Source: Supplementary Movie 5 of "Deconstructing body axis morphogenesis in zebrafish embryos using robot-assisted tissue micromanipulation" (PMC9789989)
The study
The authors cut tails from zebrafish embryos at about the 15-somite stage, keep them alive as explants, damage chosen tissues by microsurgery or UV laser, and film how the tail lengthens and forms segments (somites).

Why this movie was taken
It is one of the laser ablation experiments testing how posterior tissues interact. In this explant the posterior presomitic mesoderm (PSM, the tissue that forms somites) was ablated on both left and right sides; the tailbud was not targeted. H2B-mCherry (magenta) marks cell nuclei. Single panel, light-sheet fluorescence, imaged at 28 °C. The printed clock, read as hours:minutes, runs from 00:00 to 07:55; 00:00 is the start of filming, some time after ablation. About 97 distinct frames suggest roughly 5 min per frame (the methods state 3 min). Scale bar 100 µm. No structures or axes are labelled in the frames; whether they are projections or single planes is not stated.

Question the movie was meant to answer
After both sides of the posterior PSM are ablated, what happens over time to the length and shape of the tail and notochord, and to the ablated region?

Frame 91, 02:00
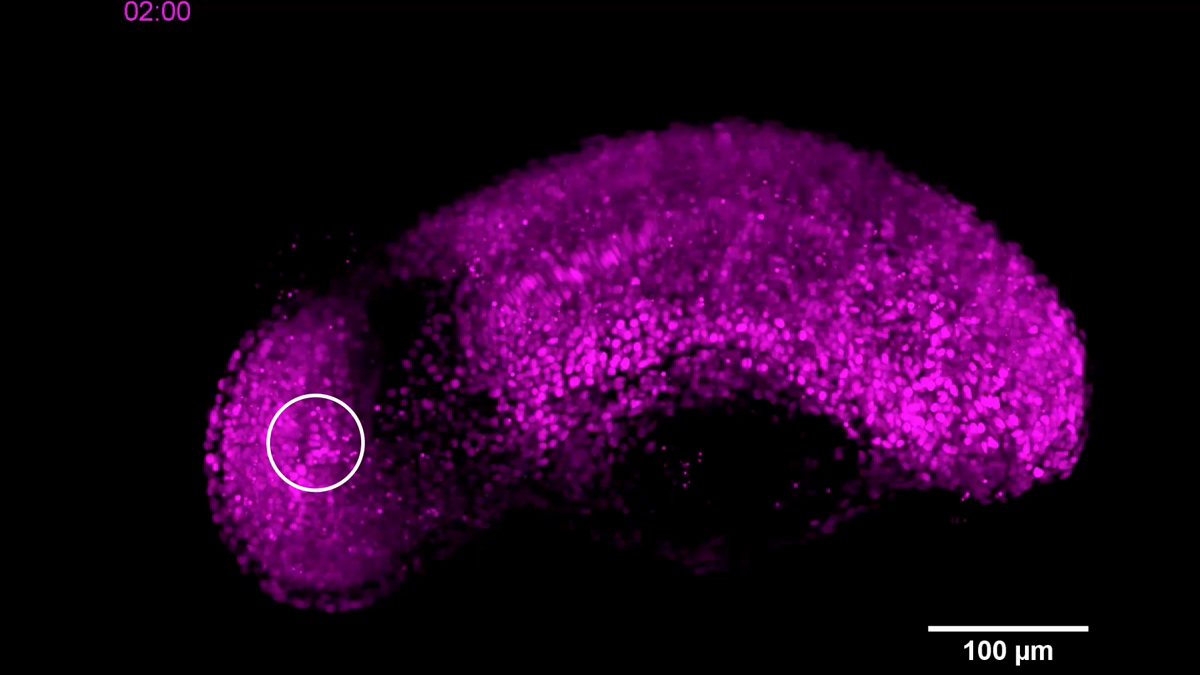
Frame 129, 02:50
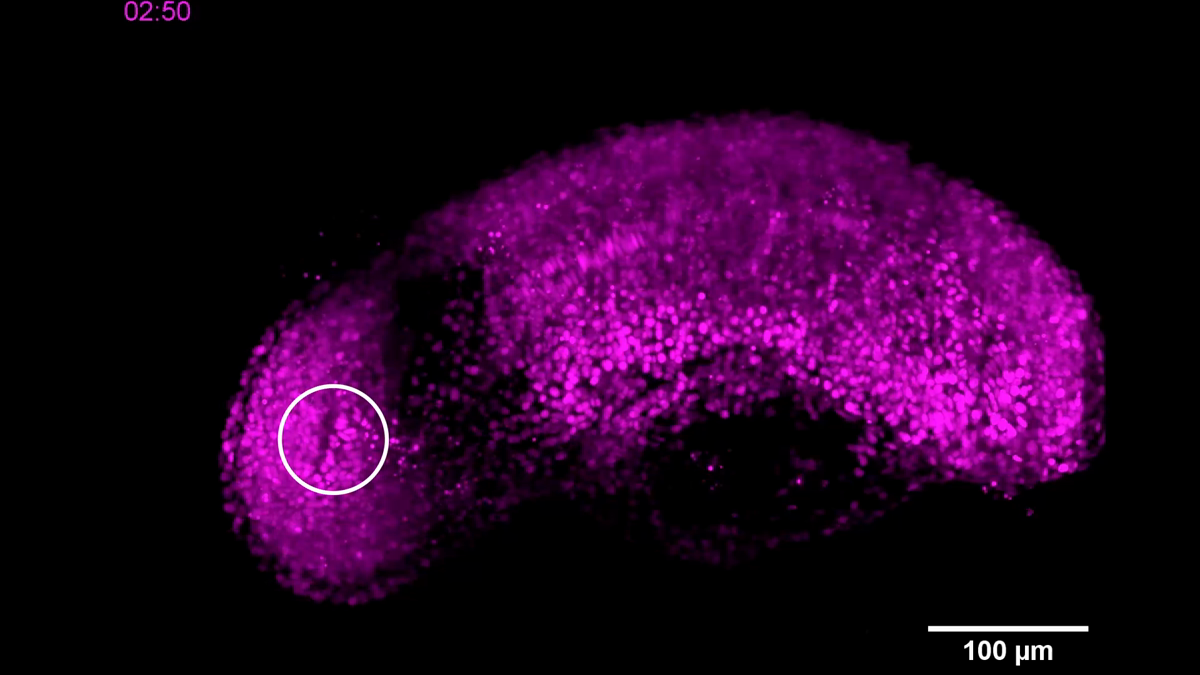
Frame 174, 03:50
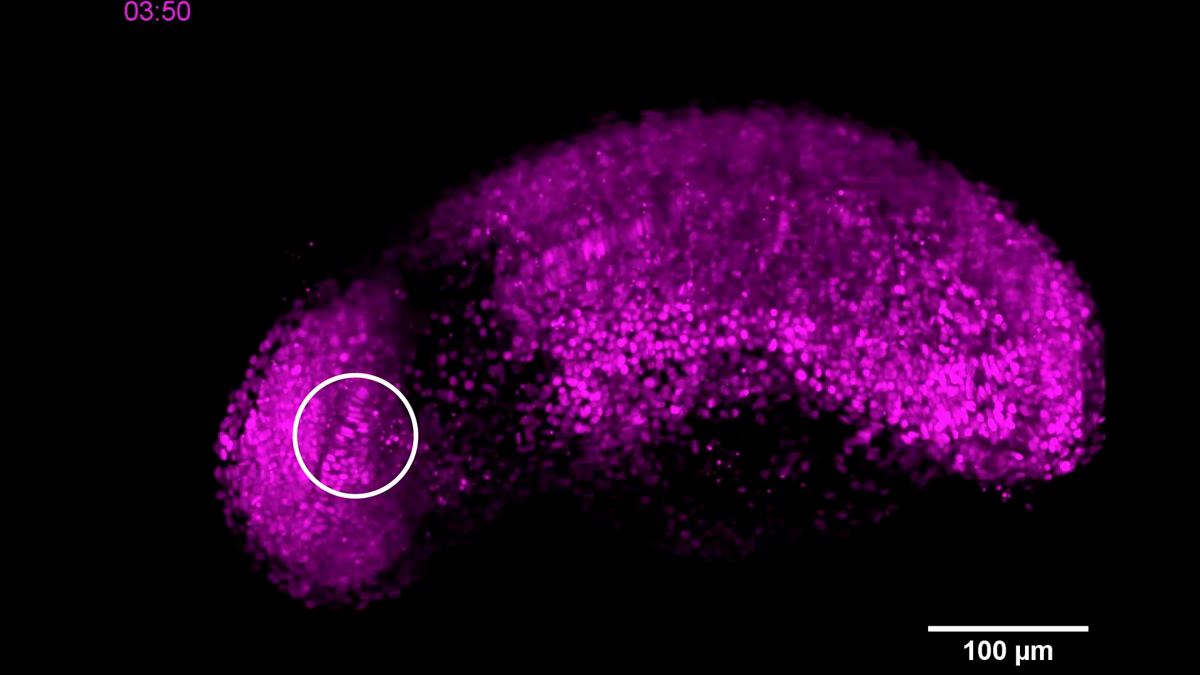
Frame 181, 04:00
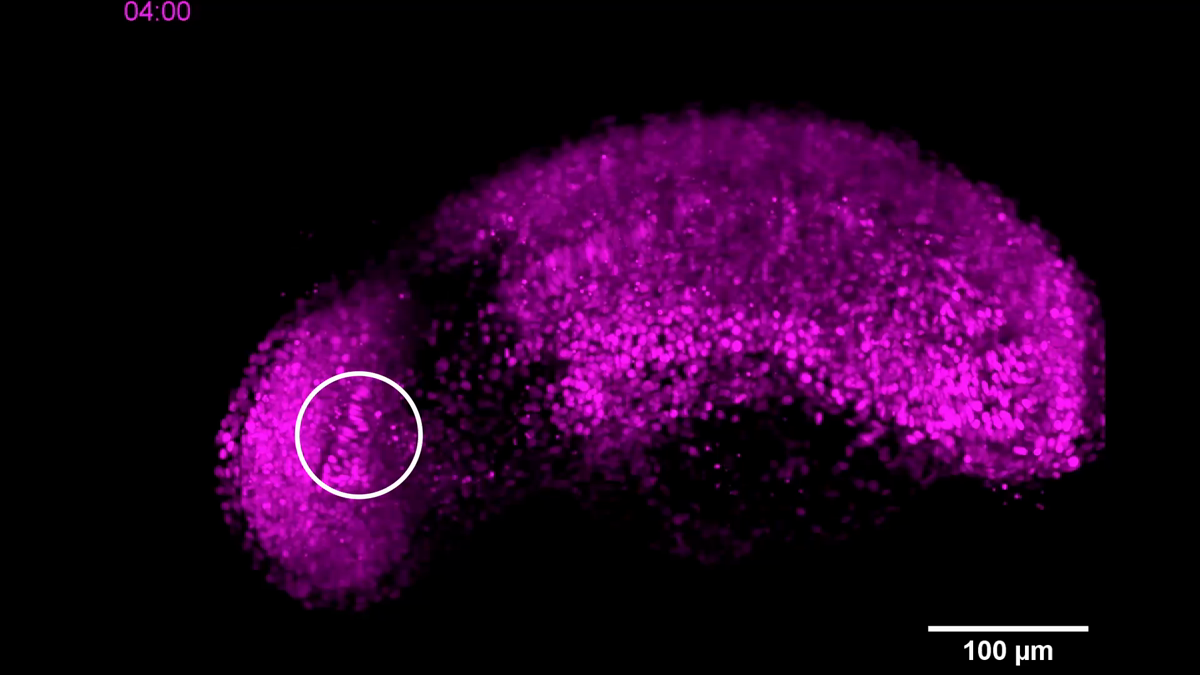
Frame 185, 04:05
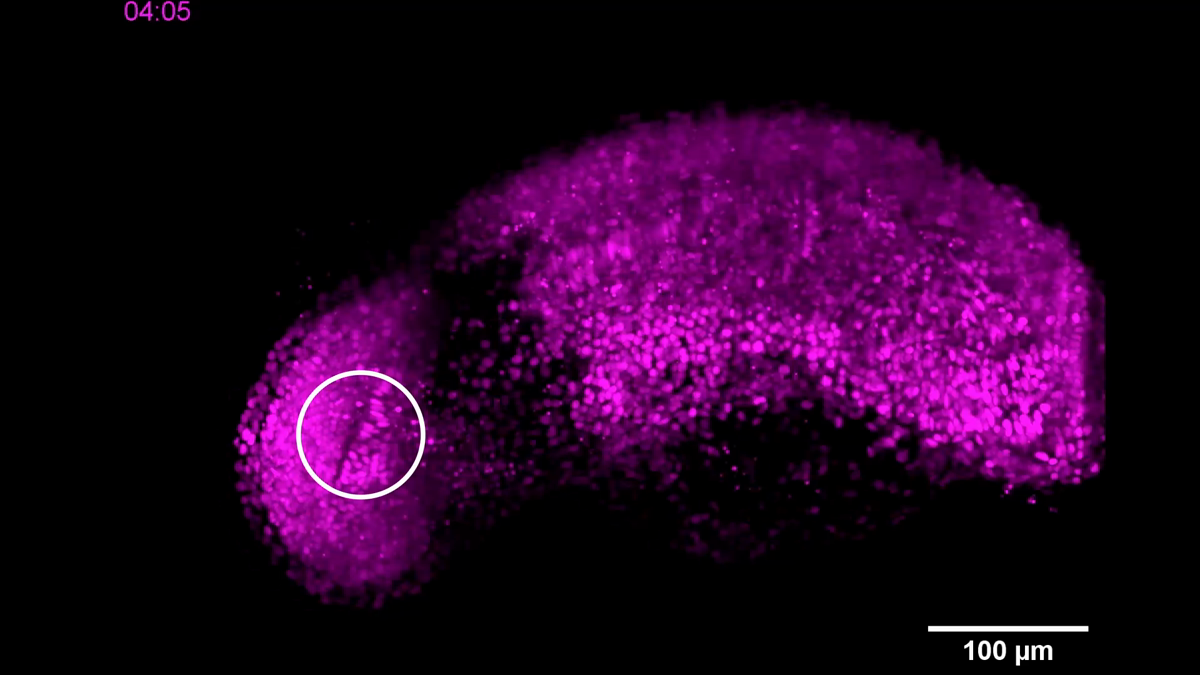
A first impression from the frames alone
Tailbud assembles a notochord-like nuclear stack with no visible link to the trunk notochord, resolving from its dorsal end to its ventral end. Frames: a small cluster seen by 02:00 resolves by about 03:50 into a ladder of flattened nuclei. The dorsal part is single-file first; the wider ventral cluster narrows later, by about 07:05, as the stack grows from roughly 60 to 95-100 µm. The gap shows no continuous stack to the trunk. Established: notochord cells intercalate into a single-file stack, the older anterior part first. Inference: the order suggests that the dorsal end is anterior and the ventral end is the progenitor end, so stacking polarity may be kept without flanking posterior PSM or visible trunk contact. The authors circled this region, so they probably noticed the rod; the order of stacking and its apparent isolation are the parts worth testing.

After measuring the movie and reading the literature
Notochord keeps building beyond a laser-made gap
In one cut zebrafish tail with tissue destroyed on both sides of its midline, the tail tip still builds a notochord-like rod of stacked cells, largely as the source paper reports; the end near the gap is slender first, but whether cells stack there first, or in isolation, is not shown.

What cannot be tested from this movie comes first: whether the rod is truly cut off from the trunk (needs the volume), whether it is notochord (needs a marker), and where its cells come from (needs tracking). Everything below is one explant of one.

The rod is real. On the tailbud side of the gap, a loose cluster about 45 um long at 02:00 becomes a ladder of flattened nuclei by 03:50 and a slender rod of about 118 um by 07:55. The ladder exceeds every comparison line at 03:50 and again at 04:15, 2 of 14 frames measured; earlier it is a cluster. The same measure peaks on the visible trunk notochord.

The order is only partly supported. The third nearest the gap is unusually narrow in 11 of 12 frames, the far third in only 2 of 12, at 07:05 and 07:55. That fits the first reader. Against it, the direct difference between ends passes in only 2 of 12 frames; rungs show in the middle and far thirds at 03:50 before the near third; the near end is narrow before any rungs exist; and a second width measure puts the near end wider before 03:00. It may partly be a tapered cluster. The rod also kinks late, contour exceeding chord by 9%; the cause is unknown.

Isolation is doubtful at the start. The movie is clipped to black in the gap, while the paper's notochord-plane image at t=0 shows dim, elongated nuclei just inside the gap in line with the trunk notochord and a faint trail to the cluster. At 8 h no bridge is visible in that plane. The rod may be the tip of a once-continuous, dimmed notochord.

The best reading is ordinary growth of the notochord tip in a tailbud that was not targeted. The source paper says so: the notochord kept elongating after this lesion, with Supplementary Fig. 15 and this movie cited, through cell addition from the progenitor domain. Its Fig. 4d shows a separate posterior piece going from cluster to rod beyond an ablated notochord. Supplementary Fig. 13 shows that a test lesion can clear a broad band. The nearest outside work opened, PMC8327291, also has posterior addition in ablated embryos.

Neither other movie opened can test this. What remains beyond the paper is the timing of narrowing at the two ends and the late kink, both from hand-marked axes in a single explant. This is an ordinary result, mostly published already.

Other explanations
1) A dimmed (bleached or damaged) notochord still joins rod and trunk. For: faint in-line nuclei at t=0; the authors draw the notochord through the dark gap in another explant; the movie is black-clipped. Against: nothing crosses at 8 h in the notochord plane; the test-ablation figure shows the beam can clear a band that includes notochord (Supp Fig. 13a), though that was a larger test lesion. About 50% at the start, 25% at the end; compatible with the main explanation. Needs the raw volume.
2) An already stacked rod that came into view. For: drift, reframing, unstated plane or projection. Against: rounded, unstacked nuclei at the tailbud end in the t=0 plane; length grows over 5 h. About 7%. Needs tracking.
3) Narrow-first is only the tapered end of a cluster, not order of stacking. For: dorsal third narrow at frame 129 before rungs; rungs not dorsal-first. Against: ventral narrowing at 07:05 is late and the ladder forms between. About 35%.
4) Not notochord. Against: ladder like the trunk stack, authors' label of the plane. About 3%. Needs a marker.
5) Newly regenerated, trunk-independent notochord: under 5%; needs lineage tracing.
6) The kink as buckling or as passive bending of the folding tailbud: undecided, load not measured.

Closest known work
Nearest: PMC9789989 (source, opened): same rod, same lesion, same explanation by progenitor addition; Fig. 4d a separate posterior piece after notochord ablation. Left as new: only the end-to-end width timing and the kink, in one explant, neither proven in cause.
PMC8327291 (opened at selected passages): zebrafish notochord ablation in whole embryos and progenitor addition at the posterior end; different lesion.
PMC13615686 (opened at selected passages): posterior progenitor addition and vacuolation; cites the source; no PSM ablation in the passages read.
PMC11845790 (opened at selected passages): dorsal tissues elongate normally in tbx16 mutants with much less PSM; earlier stage, not stacking.
PMC2966392 (not opened, search result): Ciona notochord cells form a single-file array.
Anterior-first stacking in normal zebrafish is cited as established knowledge; I did not open a paper that shows it.

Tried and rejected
My first version called the order confirmed from width alone, without a null for width; the null weakens this: the measure saturates at 14.9 um, and the direct difference passes in 2 of 12 frames. The rung index does not show dorsal-first order, and turns negative where the dorsal rod is a thin bright line. The 'stack' by 02:00 was rejected: not above null until 03:50. High gain in the gap found only scattered round nuclei, a weak negative because of black clipping. The rough trunk control was replaced by a searched axis, which passed, though a search maximum is favoured by construction. Single-cell tracking not attempted. Searches found no closer paper.

